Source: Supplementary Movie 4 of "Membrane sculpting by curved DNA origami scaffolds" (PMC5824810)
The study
The authors build DNA origami objects modelled on BAR domain proteins, with different curvatures and different membrane-binding faces, attach them to cell-sized lipid vesicles and test how the shape of the scaffold relates to the shape of the membrane. There are no living cells.

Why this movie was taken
It tests origami QI3, a moderately curved quarter-circle with three cholesteryl anchors on its convex face, so that this face binds the membrane. Giant unilamellar vesicles of DOPC were pre-incubated with QI3. Green is the origami (Atto488); red is the membrane lipid (DOPE-Atto655); overlap looks yellow. A glucose solution is added to raise the osmolarity of the outer buffer (by 10% in this assay) and lower membrane tension; this hyperosmotic stress is t = 0 s. Single panel, confocal, typically imaged at the vesicle equator. The printed clock runs from about -89 s to 105 s, roughly 1.9 s per frame. Scale bar 10 µm.

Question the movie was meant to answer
Does the outline of vesicles carrying convex-binding origami change after the hyperosmotic stress, and if so when, where and in what form?

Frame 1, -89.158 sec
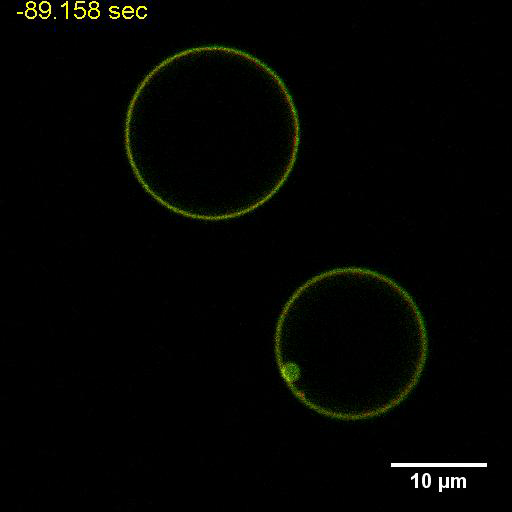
Two giant DOPC vesicles, about 17.7 and 15.3 µm across, carry a coat of QI3 origami. Each vesicle is a fluid bilayer around a fixed volume of solute, and each origami is a stiff DNA arc whose three cholesteryl anchors insert into the outer leaflet from its convex face. A coat of such arcs should favour membrane that curves inward, toward the lumen, much as inverse-BAR proteins do in cells. A tense membrane resists that bending, because any deformation needs area beyond what a sphere requires. The coming glucose addition will draw water out through the bilayer, shrinking the volume while the area stays nearly constant, and so provide slack that the scaffold could use.

For now, 89 s before the shock, both membranes appear taut: their outlines are smooth and circular, without visible undulations, buds or tubules. Origami signal follows the lipid around each whole circumference, so the coat is continuous at this resolution, and binding alone has not visibly deformed these outlines. The slight separation of origami and lipid on one flank of both vesicles is probably channel misregistration rather than uneven binding. The smaller vesicle already holds a roughly 2 µm origami- and lipid-positive body against its inner side, perhaps an earlier invagination or a trapped vesicle; it predates the stress and cannot be counted as a response.

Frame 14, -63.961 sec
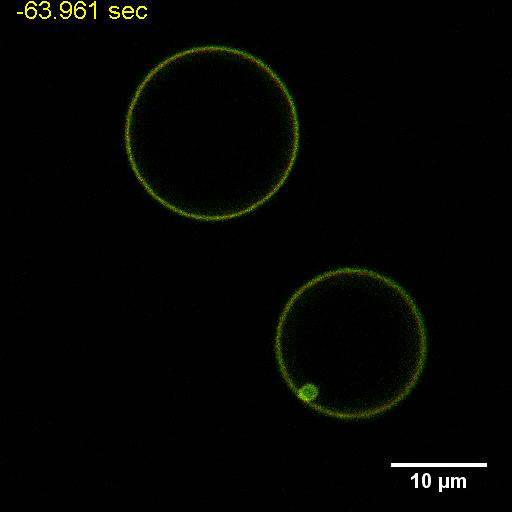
Both vesicles remain taut, smooth spheres before the shock, so the convex-bound QI3 coat is not bending the membrane over these 25 s, at least not at this resolution. The larger section keeps its diameter, while the smaller narrows by only about 1%, from 15.3 to 15.1 µm, and stays circular. That could be a slow drift of the focal plane away from its equator or slight water loss; neither has loosened the outline. This gives a nearly stable baseline for the glucose addition.

The only clear movement is inside the smaller vesicle, where the origami-rich body wanders along the inner face of the membrane. It reverses briefly, then ends about 2.6 µm from its start, always staying close to the bilayer. The reversal and the distance fit thermal diffusion of a micrometre-scale object in water, with no active force needed. Its persistent contact suggests a tether, perhaps a neck that slides freely because the bilayer is fluid, though adhesion or settling against the wall could look the same. Because origami was supplied from outside and the body carries it strongly, an earlier invagination now seems likelier than a vesicle trapped before coating, but no neck is resolved.

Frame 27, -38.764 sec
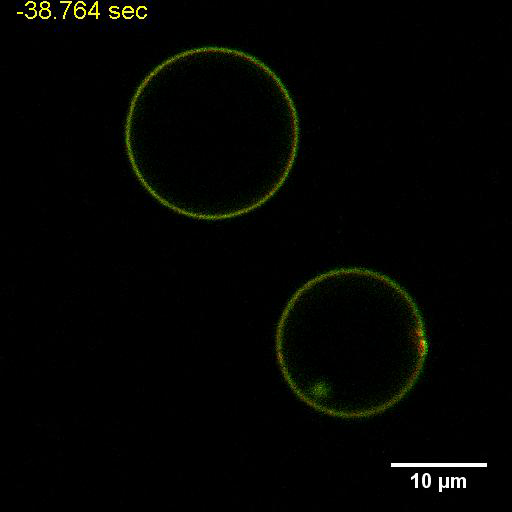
Both membranes remain spherical and smooth, so the QI3 coat is still not bending them globally 39 s before the shock. Their sections have narrowed slightly and steadily, by about 0.8% in the larger vesicle and 1.5% in the smaller. Both stay circular, so this fits a slow focal drift from the equator, or slight water loss, rather than a shape change.

The internal body of the smaller vesicle keeps wandering back and forth along the wall, then dims and blurs about 0.4 µm further inward. The body has probably slid along the curved inner face out of the confocal plane, since an object hugging a sphere above or below the equator appears nearer the centre. Detachment is possible but not needed.

On the opposite flank, a small patch rich in lipid and origami brightens abruptly after faint, intermittent lipid signal there over the preceding 20 s. This is probably a membrane fold, small bud or adhering lipid fragment drifting into focus; a new deformation cannot be excluded. The lipid and origami signals are offset in the patch, but channel misregistration makes their order across the membrane unreliable. Both structures precede the stress.

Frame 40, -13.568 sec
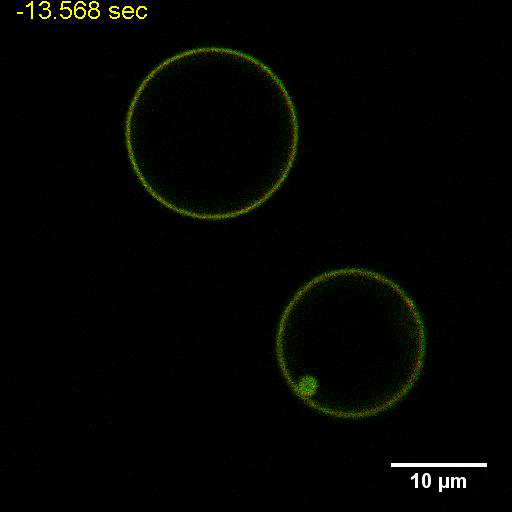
Both QI3-coated membranes are still taut, smooth spheres 14 s before the shock, so the baseline shape holds. Their sections keep narrowing very slowly, now about 1.3% and 2.4% below the start, while the smaller vesicle's rim broadens a little, as expected if the focal plane is creeping off the equator.

The internal body of the smaller vesicle returns as a sharp disc about 2 µm across by -35 s, then slides back and forth along the wall. This supports the earlier reading that it had slipped out of the focal plane rather than detached. From -27 to -16 s lipid outlines its rim while origami signal fills its interior evenly, so the body is a membrane-bound compartment holding origami, not a clump of folded bilayer. It is probably an inward bud, or an internal vesicle pinched from one, that took in origami-containing solution. Its lumen is probably sealed, because the surrounding bath is now dark.

The flank patch peaks near -35 s with a small bump outside the contour, then fades by -27 s. Quick loss without a lasting scar favours a mobile bud or adhering fragment leaving focus, though reabsorption is possible. Smaller lipid-rich spots then flicker on a neighbouring stretch of wall, so this vesicle carries a few lipid bodies before any stress. None signals scaffold-driven reshaping of the whole vesicle.

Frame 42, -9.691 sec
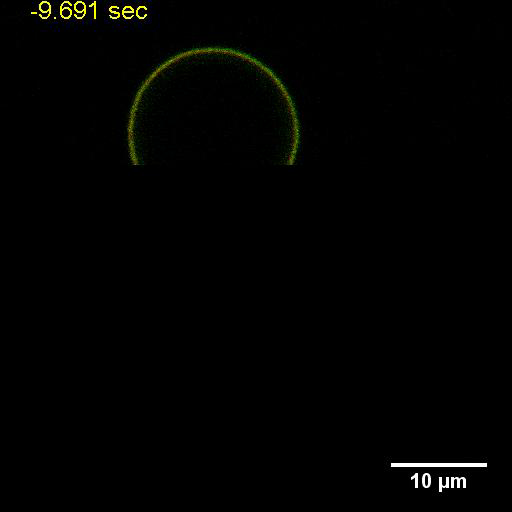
The last complete view, at -11.6 s, shows both QI3-coated vesicles still spherical and smooth, so the coat has not bent either membrane before the shock. At -9.7 s the scan stops partway down the field, probably because acquisition was paused to add the glucose. The absence of the smaller vesicle and the lower half of the larger one therefore reflects unrecorded lines, not rupture or loss of membrane. The recorded arc of the larger vesicle keeps its curvature, with lipid and origami still following it together, as expected of a membrane under enough tension to resist the scaffold.

In the smaller vesicle, the internal origami-filled compartment was still beside the wall at -11.6 s, having shifted by less than a micrometre, consistent with its earlier thermal wandering. A small lipid-rich spot also appeared near its base in that frame. It resembles spots seen earlier elsewhere on the same wall, so small lipid bodies probably travel on this membrane before the stress. Neither vesicle's full outline can be judged again until scanning resumes.

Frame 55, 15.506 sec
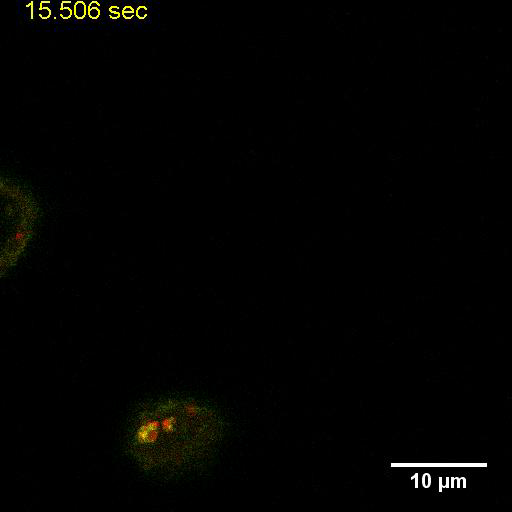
After the hyperosmotic shock, both QI3-coated membranes have gained local structure: compact lipid-rich bodies, some also bright for origami, now sit at or just inside walls that were mostly smooth. They are present when recording resumes at 7.8 s, so their onset falls in the unrecorded gap that spans t = 0. Water efflux has probably freed membrane area that collects into small buds and folds. This step need not involve the convex scaffold: in companion movies of the same assay, vesicles with non-binding or flat-faced origami also gain lipid-rich bodies within 8–10 s while their outlines stay smooth and nearly circular. Uncoated vesicles likewise store freed area in inward buds after glucose shock (PMC10859933).

Injection flow probably carried the vesicles sideways and away from the equatorial plane, if these are the same two. The broad, dim rims and 8–11 µm section of the smaller one fit an off-equator cut; the companion vesicles shrink by only 14–16% in diameter, so deflation alone cannot explain so small a section. Two bodies project outside its rim at 7.8 s, and by 9.7–15.5 s a bright multilobed cluster moves from the rim into its section. These bodies therefore do not yet reveal a preferred bending direction, and the outline itself cannot be judged off the equator.

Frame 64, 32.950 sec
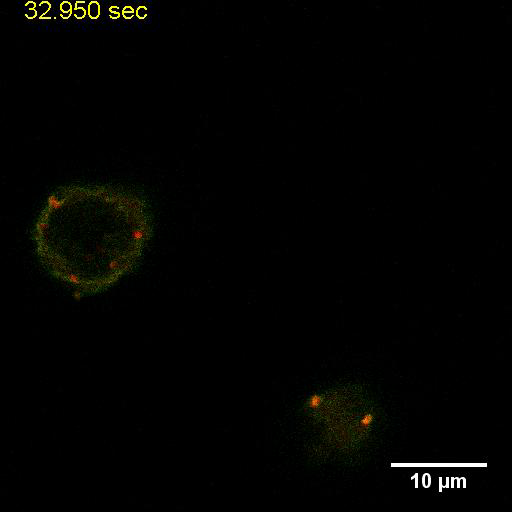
The deflated membranes keep their compact bodies rather than returning to plain walls, which suggests that part of the area freed by water loss is now stored in many small structures. When the larger vesicle comes fully back into view by 31 s, about five submicrometre, lipid-rich bodies dot its wall and inner side, absent from its smooth baseline. Many look like inward buds, but companion vesicles with flat or non-binding origami gain similar bodies, so these are not by themselves evidence of scaffold curvature. Some also lie outside: one projects from the larger vesicle at 17–21 s, another at its upper left at 31 s and a fainter one at its base at 33 s. Outward buds or adhering fragments are therefore present too.

A better sign of bending is the contour itself: at 21 s the smaller vesicle's section is angular and dips inward beside one body, although the cut is off the equator. Its multilobed cluster drops out of view by 23 s; with only a hazy, roughly 7 µm cap in focus by 33 s, it probably left the plane rather than dissolved. Both vesicles shift together by 10–13 µm between 27 and 31 s, indicating flow or stage repositioning, and these sections cannot measure shrinkage.

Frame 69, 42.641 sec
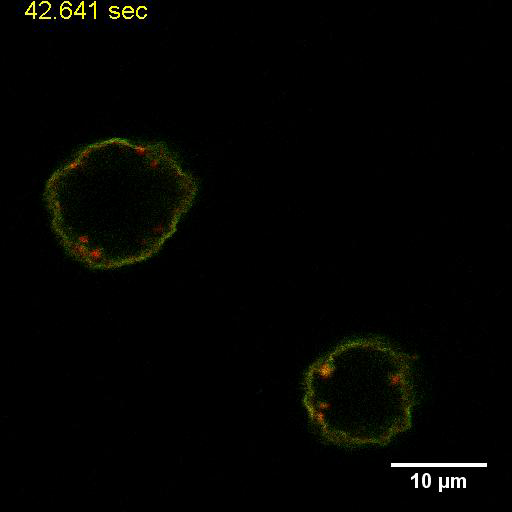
The slack membranes are now deformed along much of their circumference, with structure beyond isolated bodies. As both vesicles return toward the equatorial plane at 41–43 s, their rims sharpen and their contours prove irregular. The larger vesicle is nearly square at 39 s, then keeps flattened stretches meeting at blunt corners; the smaller is scalloped, with shallow inward dips between outward ridges. This is where the QI3 coat differs from the companion coats: at similar times after the same shock, vesicles with flat or non-binding origami are smooth circles, and those with concave-face origami carry outward tubules on a smooth wall. The corrugation therefore points to the convex-bound arcs, although an off-equator cut exaggerates it here.

The larger contour changes between successive scans at 37–41 s, fitting a soft membrane, but motion and focal change contribute.

Compact bodies persist, many against or inside the walls, including two that stay with the smaller vesicle from its cap view onward. Others mark outward corners of the larger vesicle until 41 s, so the bodies do not share one bending direction. The sections' growth, to about 13 and 10 µm on average, reflects refocusing rather than swelling.

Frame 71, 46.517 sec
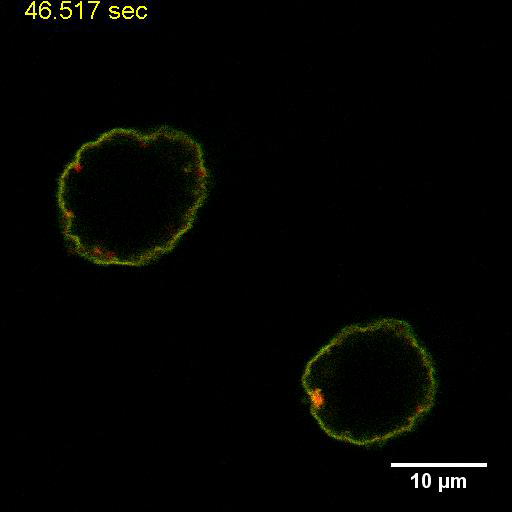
The slack, coated membranes now show inward folding more clearly, because both sections are sharper and probably nearer the equator. The larger vesicle is scalloped: rounded outward lobes meet at narrow inward cusps, and several lipid-rich bodies sit at or just inside these cusps. A cusp and its body on one flank persist across scans, while the dent at the top deepens by 46.5 s. Sharp inward cusps between broad outward lobes are what a convex-bound coat should favour once water loss frees area. The bodies may be inward buds drawing in the membrane around them, but similar bodies sit on smooth walls in the flat-origami companion movie, so a body alone does not make a cusp. No necks are resolved.

In the smaller vesicle, a bright lipid-dominated body, up to 2 µm long and also carrying origami, occupies an inward dent at 44.6 and 46.5 s. It is unlikely to be the internal compartment seen before the shock: there origami signal was about twice the lipid signal, whereas here it is only about half. It is probably a cluster of buds or folded membrane. The rest of this contour is smoother than at 42.6 s, so that scalloping was probably partly local to the off-equator cut. Its section widens to about 12.5 µm through refocusing, not swelling.

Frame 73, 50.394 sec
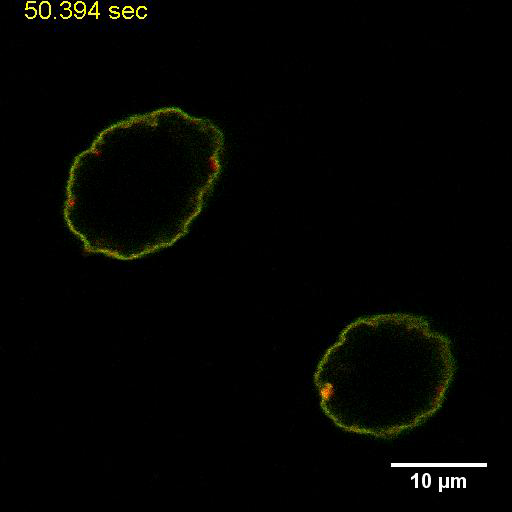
The slack membranes now show two kinds of inward bend: transient undulations, and cusps that stay with a compact body. The larger vesicle's top dent flattens within one scan, by 48.5 s, so its earlier deepening was not a progressive invagination. Its lower wall also smooths, then regains shallow dips and a blunt corner at 50.4 s. Two lipid-rich bodies on opposite flanks meanwhile keep their inward notches, as does the bright lipid- and origami-positive body of the smaller vesicle. Curved origami may be stabilising these sites while the bodyless membrane fluctuates, although small focus shifts could also change the contour.

The larger vesicle stretches obliquely to about 18 by 13 µm, a shape that needs more area than a sphere of equal volume and so shows that slack remains. Flow may contribute, since both vesicles drift. New notches along the top of the smaller vesicle appear too briefly to call folds.

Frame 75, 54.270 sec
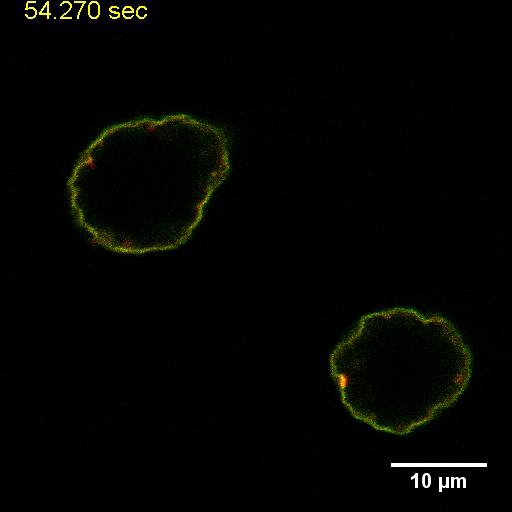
The slack membranes keep reshaping, and inward bends recur where compact bodies sit. In the larger vesicle, the top dent that had nearly vanished returns at 52.3 s and remains, shallower, at 54.3 s, with a lipid-rich spot just beneath it. My earlier contrast between body-marked cusps and bodyless undulations was therefore too sharp, since this dent may mark a small fold whose depth fluctuates. Conversely, the upper-left body stays while its notch becomes shallow, so a body does not guarantee a deep cusp.

The vesicle also becomes less elongated as its opposite flank bows inward, probably redistributing spare area rather than losing it.

In the smaller vesicle, a notch beside the top now lasts through three scans, making it a better candidate fold than I allowed. The bright origami- and lipid-positive body still sits at an inward cusp although the vesicle has drifted about 1.5 µm, which favours attachment. All this fits convex-bound origami stabilising inward curvature, but passive buckling remains possible.

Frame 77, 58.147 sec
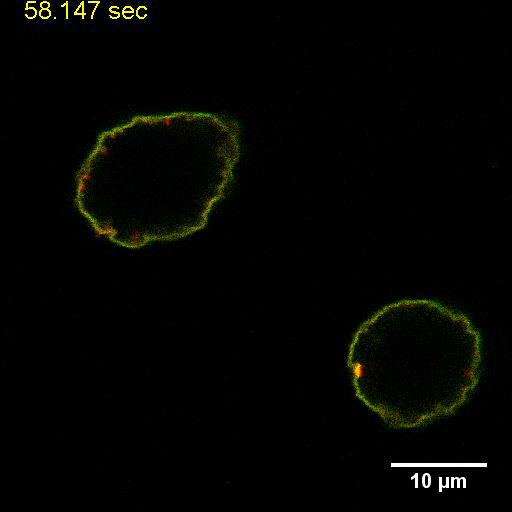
The slack, coated membranes keep exchanging one set of bends for another without progressing to deeper invagination. The larger vesicle pulls briefly into a blunt point on its upper right at 56.2 s, then rounds off by 58.1 s, as expected of a membrane with area to spare. Its top dent flattens while the lipid-rich spot beneath it remains, again showing that a compact body can outlast its dent. Meanwhile the lower wall gains a lobe bounded by inward steps, with bodies nearby.

The smaller vesicle becomes rounder. Its top notch grows shallow and appears further along the wall in each scan, leaving only a slight corner with a lipid-rich spot. The notch may be a fold sliding in the fluid bilayer, or separate undulations, so my case for a stable fold weakens. The bright origami- and lipid-positive body keeps its inward cusp while the vesicle drifts about 1.5 µm, so it is still the best candidate for scaffold-held inward curvature. The rounding does not show that tension has returned, because slight refocusing could also smooth the section.

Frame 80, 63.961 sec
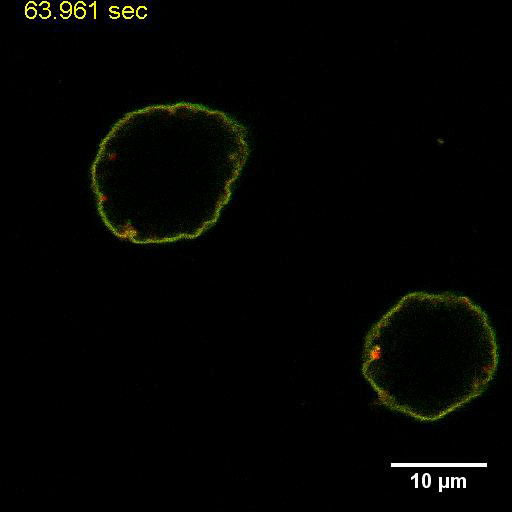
The smaller vesicle's membrane is still slack: its roundness at 58.1 s was brief, supporting the view that tension had not returned. By 60.1 s its upper-left wall flattens and steps inward, and by 64.0 s straight stretches meeting at blunt corners make it polygonal. The flattened wall persists through three scans, longer than most earlier undulations, so it may be a patch where crowded origami stiffens the membrane; passive buckling remains possible. The bright lipid- and origami-positive body keeps its inward notch as the vesicle drifts, and by 64.0 s sits slightly deeper, again favouring attachment. Near the bottom left, however, a faint body also reaches outside the wall, so not every structure is clearly inward.

The larger vesicle becomes less elongated while small ripples return along its lower right. The notch beside its upper-left body smooths between 60.1 and 62.0 s, leaving the body about 1 µm inside the wall. It could be a bud on an unresolved neck, a bud that has detached, or one attached outside this plane.

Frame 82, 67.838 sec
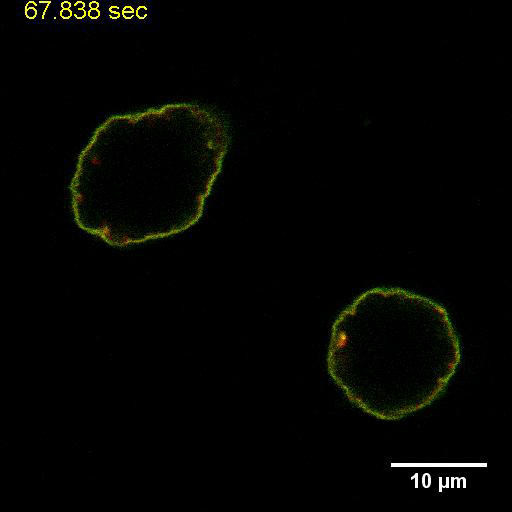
The slack membrane keeps folding inward at a few body-marked sites while the walls between them change shape. In the larger vesicle, the upper-left wall flattens by 65.9 s and is a shallow concave stretch by 67.8 s, and the vesicle becomes more angular. A sharp inward step also forms at the lower-left body, which carries both lipid and origami and had reached slightly outside the wall one scan earlier. This body therefore does not bend the membrane in one clear direction. The upper-left body stays well inside the wall as the vesicle drifts about 2 µm, which fits a hidden tether or simple carriage with the lumen.

In the smaller vesicle, the flattened upper-left wall becomes a notch with a lipid-rich spot, weakening my suggestion of a stiff, origami-crowded patch. The bright body's own notch smooths, leaving it about 1 µm inside, so its cusp is less permanent than I argued. It may be a bud on an unresolved neck. The break in the wall at 65.9 s was sudden movement during scanning, not rupture.

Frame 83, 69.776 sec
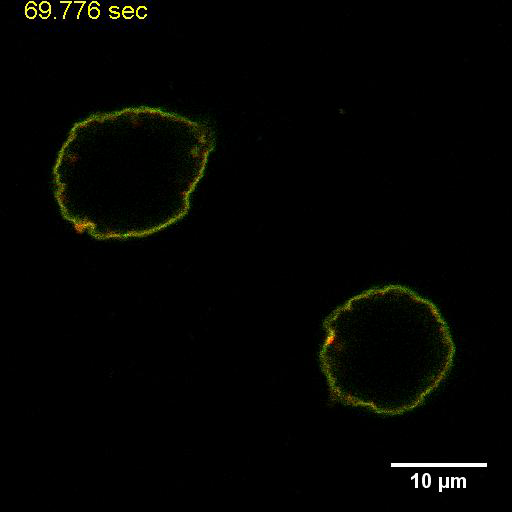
The slack membrane still trades shallow bends between sites, while its deepest folds stay next to compact bodies. In the larger vesicle, the concave upper-left stretch bulges out again and the rippled top relaxes into a dome, so both were passing undulations. The lower-left step instead sharpens into an inward hook about 1 µm deep, and the lipid- and origami-positive body beside it now sits at the fold's outer mouth. It could be an adhering fragment that the membrane is starting to wrap, or crumpled membrane rotating through the section; a simple inward bud now looks less likely there. The inward step on the lower right persists, and the upper-left body keeps its roughly 1.5 µm distance from the wall.

In the smaller vesicle, the bright body is back against the wall and its inward cusp returns, favouring a tether over detachment. Convex-bound origami may help hold these folds, but one scan cannot separate scaffolding from buckling or drift.

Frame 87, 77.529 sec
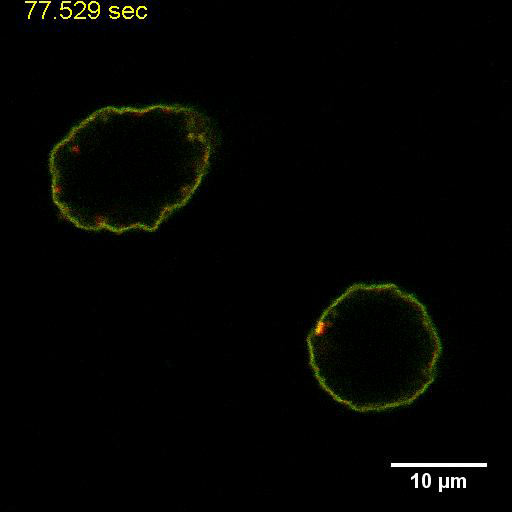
The slack membranes still bend and relax within single scans, and no fold visibly deepens into a lasting invagination. In the larger vesicle, the lower-left hook opens by 73.7 s, leaving its body projecting outside; by 75.6 s that body is gone and the wall is smooth. This argues against the progressive wrapping I suggested and fits a fragment or outward fold leaving focus. The smoothness is brief: by 77.5 s the lower wall is scalloped, with inward notches between blunt ridges, one beside a lipid-rich body that was already faintly visible there. The upper-left body also reappears inside the wall, so its absence was probably excursion from the plane.

In the smaller vesicle, a sharp upper-left notch smooths by 73.7 s. The bright body's cusp deepens, then nearly vanishes by 77.5 s, yet the body stays at the wall, supporting a tether. Convex-bound origami may favour these inward bends, but their reversibility equally fits fluctuations of an untensed membrane.

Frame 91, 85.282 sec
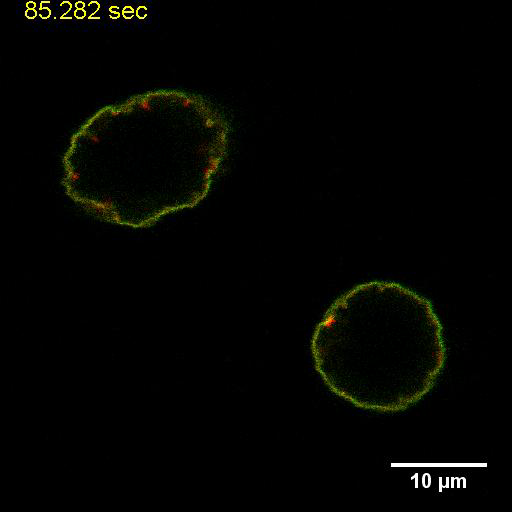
The slack membrane of the larger vesicle keeps undulating, while the smaller one is settling. The larger vesicle's scalloped lower wall smooths by 79.5 s, so those notches were transient. By 83.3 s its right flank steps inward beside a lipid-rich body, with a concave stretch below; the step is shallower at 85.3 s, although the body and concavity remain. At the lower left, a different bend grows from scan to scan, from about 0.2 to 0.5 µm deep between 81 and 85 s, next to a body. About seven bodies now sit at or inside this section's wall, with none clearly outside. The upper-left body stays roughly 1.5–2 µm inside as the vesicle drifts, so a hidden tether is still possible.

Many bodies repeatedly show more lipid than origami signal, which makes random movement between channel scans a less likely explanation. Lipid-dominated bodies also line the smooth wall under flat-faced origami in the companion movie, so this imbalance seems to belong to the buds formed on deflation rather than to convex binding. They may carry sparser origami or hold membrane the coat cannot reach.

In the smaller vesicle, the outline has been nearly round since about 75 s, with undulations roughly half as large as before, so its spare area may be going into buds. Its bright lipid-rich body keeps its place at the wall and regains a small cusp, again favouring attachment. No neck is resolved.

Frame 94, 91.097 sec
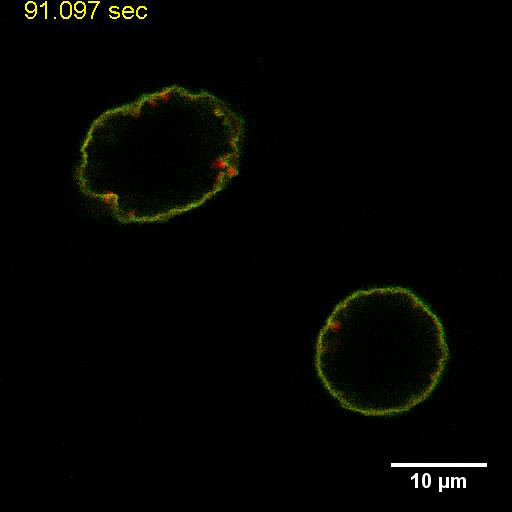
The slack membrane of the larger vesicle now makes its deepest inward fold so far. The lower-left bend keeps growing through every scan, and by 91.1 s the bilayer there forms a nearly right-angled step reaching at least 1.2 µm inward, with a lipid- and origami-positive body at its tip. From a trace depth at 81 s this took about 10 s, unlike the ripples that come and go within one or two scans, so the fold is held or driven rather than a single thermal undulation. Convex-bound arcs crowding along the inward bend could do this, or a body could be pulling the wall in; refocusing could sharpen the step but hardly produce five successive increases. A hook formed in the same region at about 70 s and later opened, so this membrane may be prone to bend here.

On the right flank, two lipid-rich bodies persist from 87.2 s, one inside the wall and one at or slightly outside it, so bending direction is less uniform than I suggested at 85.3 s. The lower right wall changes from concave to scalloped to smooth, another passing undulation.

The smaller vesicle stays nearly round. Its tethered body dims by 89.2 s and loses its cusp, probably by leaving focus, but remains near the wall.

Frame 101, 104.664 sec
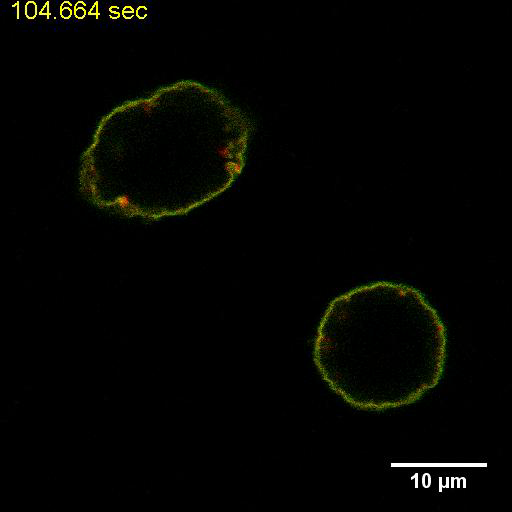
The larger QI3-coated membrane remains deformed 105 s after the shock, while the smaller has nearly settled. The larger vesicle's deep lower-left fold stays about 0.9 µm deep until 97 s, then opens gradually to about 0.4 µm by 101–103 s and is a clear notch again at 104.7 s. The lipid- and origami-positive body stays beside it throughout, so the site outlasts any one fold depth. At the top, a wall that is smooth at 95–97 s has a sharp cusp over a lipid-rich spot at 98.8 s, which remains shallower to the end. On the right flank, bodies and short membrane loops gather mostly inside the contour, probably crumpled or budded bilayer.

The smaller vesicle stays nearly round, about 12.9 µm across, with only shallow corners and dips; its bright body recovers at 93.0 s, then mostly fades, probably through focus.

Overall, smooth spheres gave way to fluctuating outlines, with inward bends somewhat sharper than outward ones and no resolved tubules. Bare vesicles also ripple on deflation, but their undulations iron out within tens of seconds (PMC10859933), and companion vesicles with non-binding or flat-faced origami end smooth and round. Persistent corrugation is therefore best explained by convex-bound arcs that favour inward curvature. The bodies are a weaker sign, since the other coats produce them too.

